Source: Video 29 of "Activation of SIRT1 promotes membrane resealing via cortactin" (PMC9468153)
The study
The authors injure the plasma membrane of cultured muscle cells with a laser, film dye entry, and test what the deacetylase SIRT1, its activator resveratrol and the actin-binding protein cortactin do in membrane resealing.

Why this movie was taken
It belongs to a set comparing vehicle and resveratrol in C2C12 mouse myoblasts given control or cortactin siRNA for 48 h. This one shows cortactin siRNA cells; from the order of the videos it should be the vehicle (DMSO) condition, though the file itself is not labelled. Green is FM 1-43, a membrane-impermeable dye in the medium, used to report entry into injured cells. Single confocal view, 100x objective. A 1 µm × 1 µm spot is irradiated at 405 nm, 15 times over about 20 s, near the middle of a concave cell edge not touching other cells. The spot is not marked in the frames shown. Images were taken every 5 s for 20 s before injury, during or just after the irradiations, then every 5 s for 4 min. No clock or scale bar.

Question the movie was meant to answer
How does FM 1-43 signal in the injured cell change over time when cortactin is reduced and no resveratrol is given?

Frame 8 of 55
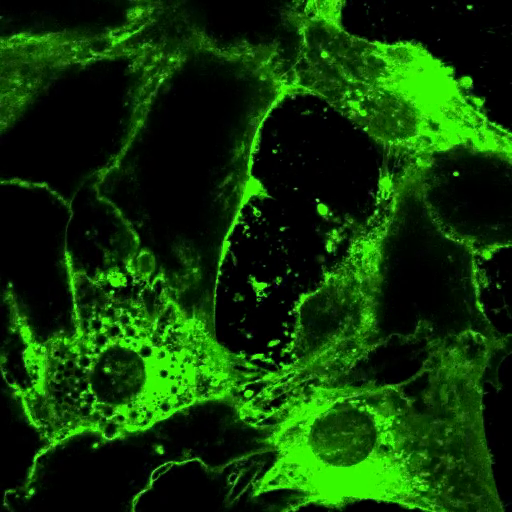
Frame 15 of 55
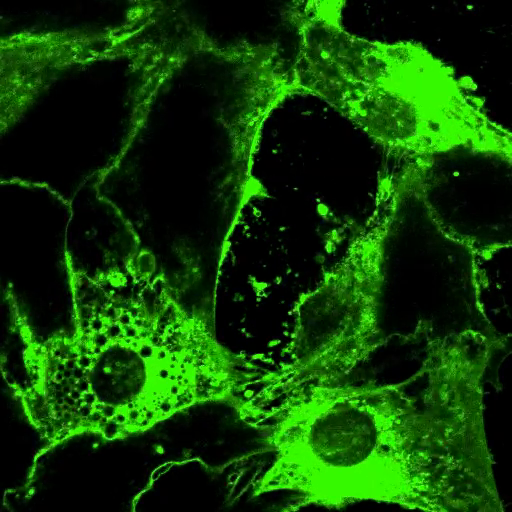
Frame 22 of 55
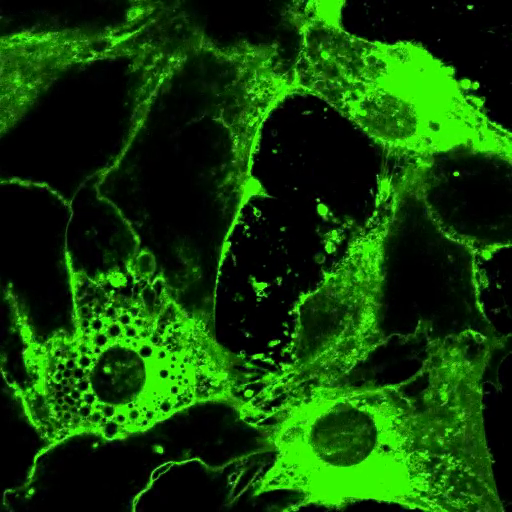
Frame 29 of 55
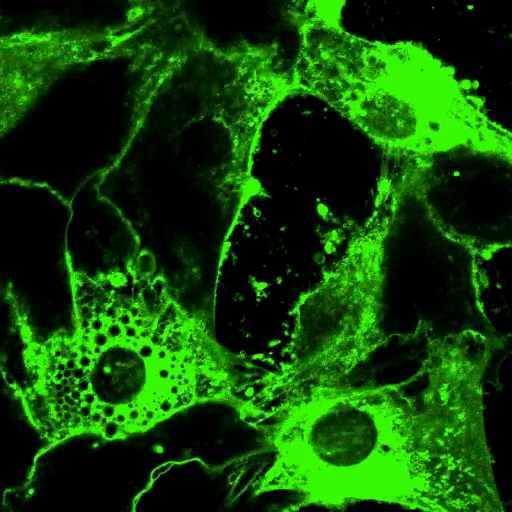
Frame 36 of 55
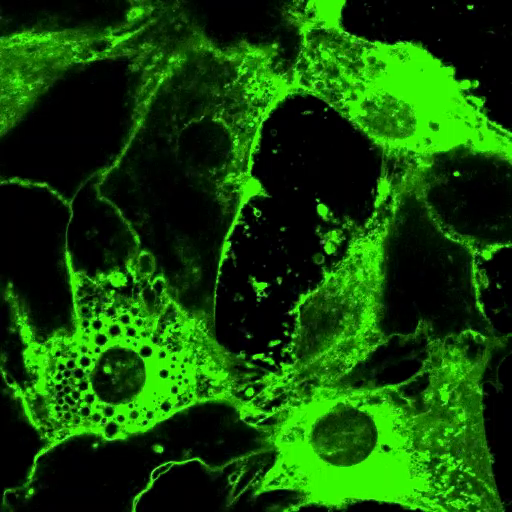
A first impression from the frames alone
The wound zone stops brightening within about a minute while the rest of the cell fills for three more minutes without draining it. Seen: label near the wound rises early and then holds, while label appears later around the nucleus, beside the triangular patch and on the far side. The wound zone never visibly dims. Established: FM 1-43 reports membrane-bound dye, so a plateau near the wound can mean local membrane saturation as well as closure. Inference: the wound zone acts as a held source and the cell as a slow diffusive sink, so a wound-side region of interest would score this cell as repaired and a whole-cell region would score it as not repaired. The choice of region could therefore change the conclusion about cortactin. Continuing supply could be a small leak, endocytosis or membranes out of plane.

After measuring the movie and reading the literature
Dye stops rising at wound, keeps spreading
In a laser-wounded muscle cell, dye beside the wound nearly reaches its final brightness within about a minute and stays there while the rest of the cell fills for three more minutes, so a wound-only reading and a whole-cell reading look different, although neither shows when the hole closed.

What is not tested comes first: nothing in these movies measures when the hole closed. What is seen is where the dye is.

FM 1-43 shines when bound to membrane. In this cell, the injury falls between frames 5 and 6 at the edge, close to the X of Fig. 6e, which shows this cell as DMSO. Within 12 px of the wound the signal rises by 115 grey levels by about frame 17-24 and stays there to frame 55. Farther rings start later and keep rising: 90% of the gain at 60-80 px and 97% at 80-100 px come after about frame 17. This holds for nine choices of wound centre and for a shrunken outline. It is not drift, clipping or frozen compression. The plateau is local: a patch about 31 px away goes on brightening.

The pattern is in 4 of 6 cells, including a plain vehicle cell (S1), so it is not special to cortactin loss. S27 is a clear exception, with 38-51% of its wound gain coming late. S28 has a flat or falling wound zone and little distal filling, but its edge moves, so it is a poor control for a closed wound.

The reader's held-source explanation is partly supported. A simple pool cut off early fits badly. When membranes can saturate, the answer depends on how much unbound dye the cell holds: with free pool equal to or less than capacity a source lasting at least 120 s fits best, and with ten times more, early closure fits best; with unlimited ring capacities, early closure is never worse. Local filling plus outward spread is likely (0.8); continued entry is an inference (0.6). Uninjured neighbours brighten from before injury, so some distal signal may be ordinary uptake.

Does the region matter? The two readings differ in this cell. The authors measured the whole cell, so their curves are not changed, and single cells per condition cannot test the cortactin conclusion.

The main and supplementary FM figures opened plot only whole-cell signal. The nearest paper, PMC4546166, already compares wound and remote signal; others measure beside the wound (PMC4992861) or call a plateau repair (PMC7432481). This is a good example of a known limit of the assay. A second impermeant dye added at 60 s would settle it.

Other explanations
1) Early closure, then redistribution of unbound or out-of-plane dye to unsaturated membranes. For: the large-free-pool and free-capacity fits; single plane. Against: most of the in-plane gain comes late (first five rings, 288k of 508k) and the capacity-limited fits. About 0.35. 2) Constitutive uptake or general leakiness of this dish supplies the distal signal. For: uninjured neighbours go 104 to 145 from before injury. Against: injured cell flat before injury (25.2 to 25.3), filling is a front from the wound, the pattern is also in S1 where uninjured cells go 70.6 to 73.6. In S30 uninjured cells also rise (79 to 91), S7 76 to 82. Main cause 0.1; part contributor likely. 3) Clipping or frozen compression: under 0.05 for S29; S1 steps at its keyframe, so its plateau timing is insecure. 4) Bleaching balancing entry at the wound: 0.1, untested.

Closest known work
Nearest: PMC4546166 (opened) quantifies FM 1-43 within and remote to the wound; transient local rise in repaired and widespread rise in GRAF1-deficient myotubes. Same regional contrast; what is left here is a wound plateau that persists while the remote signal grows. PMC4992861 (opened) measures a 200 um2 area beside the damage and describes filling of the entire fibre. PMC7432481 (opened) takes plateau of FM1-43 as repair. PMC7895973 (opened) models diffusion with hole closure for calcium, not FM dye. PMC6594621 (opened) same group, cell fluorescence. PMC4942495 (opened) no match to the words searched. Passages only were read, not full papers.

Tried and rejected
Clipping, drift, frozen blocks rejected as the main cause. The linear closed-pool fit also fails for S28, S30 and S27, so it has no closed case to prove itself on. S28 as a positive control for a fall is weak: its edge moves about 2.6 px by frame 55, the sign of the change depends on the chosen centre, its bleach and dye positions differ, and 55% of its small summed ring gain is also late. S1 and S7 outlines come from the final gain, so their whole-cell values are biased up. First mass-share code failed, redone.

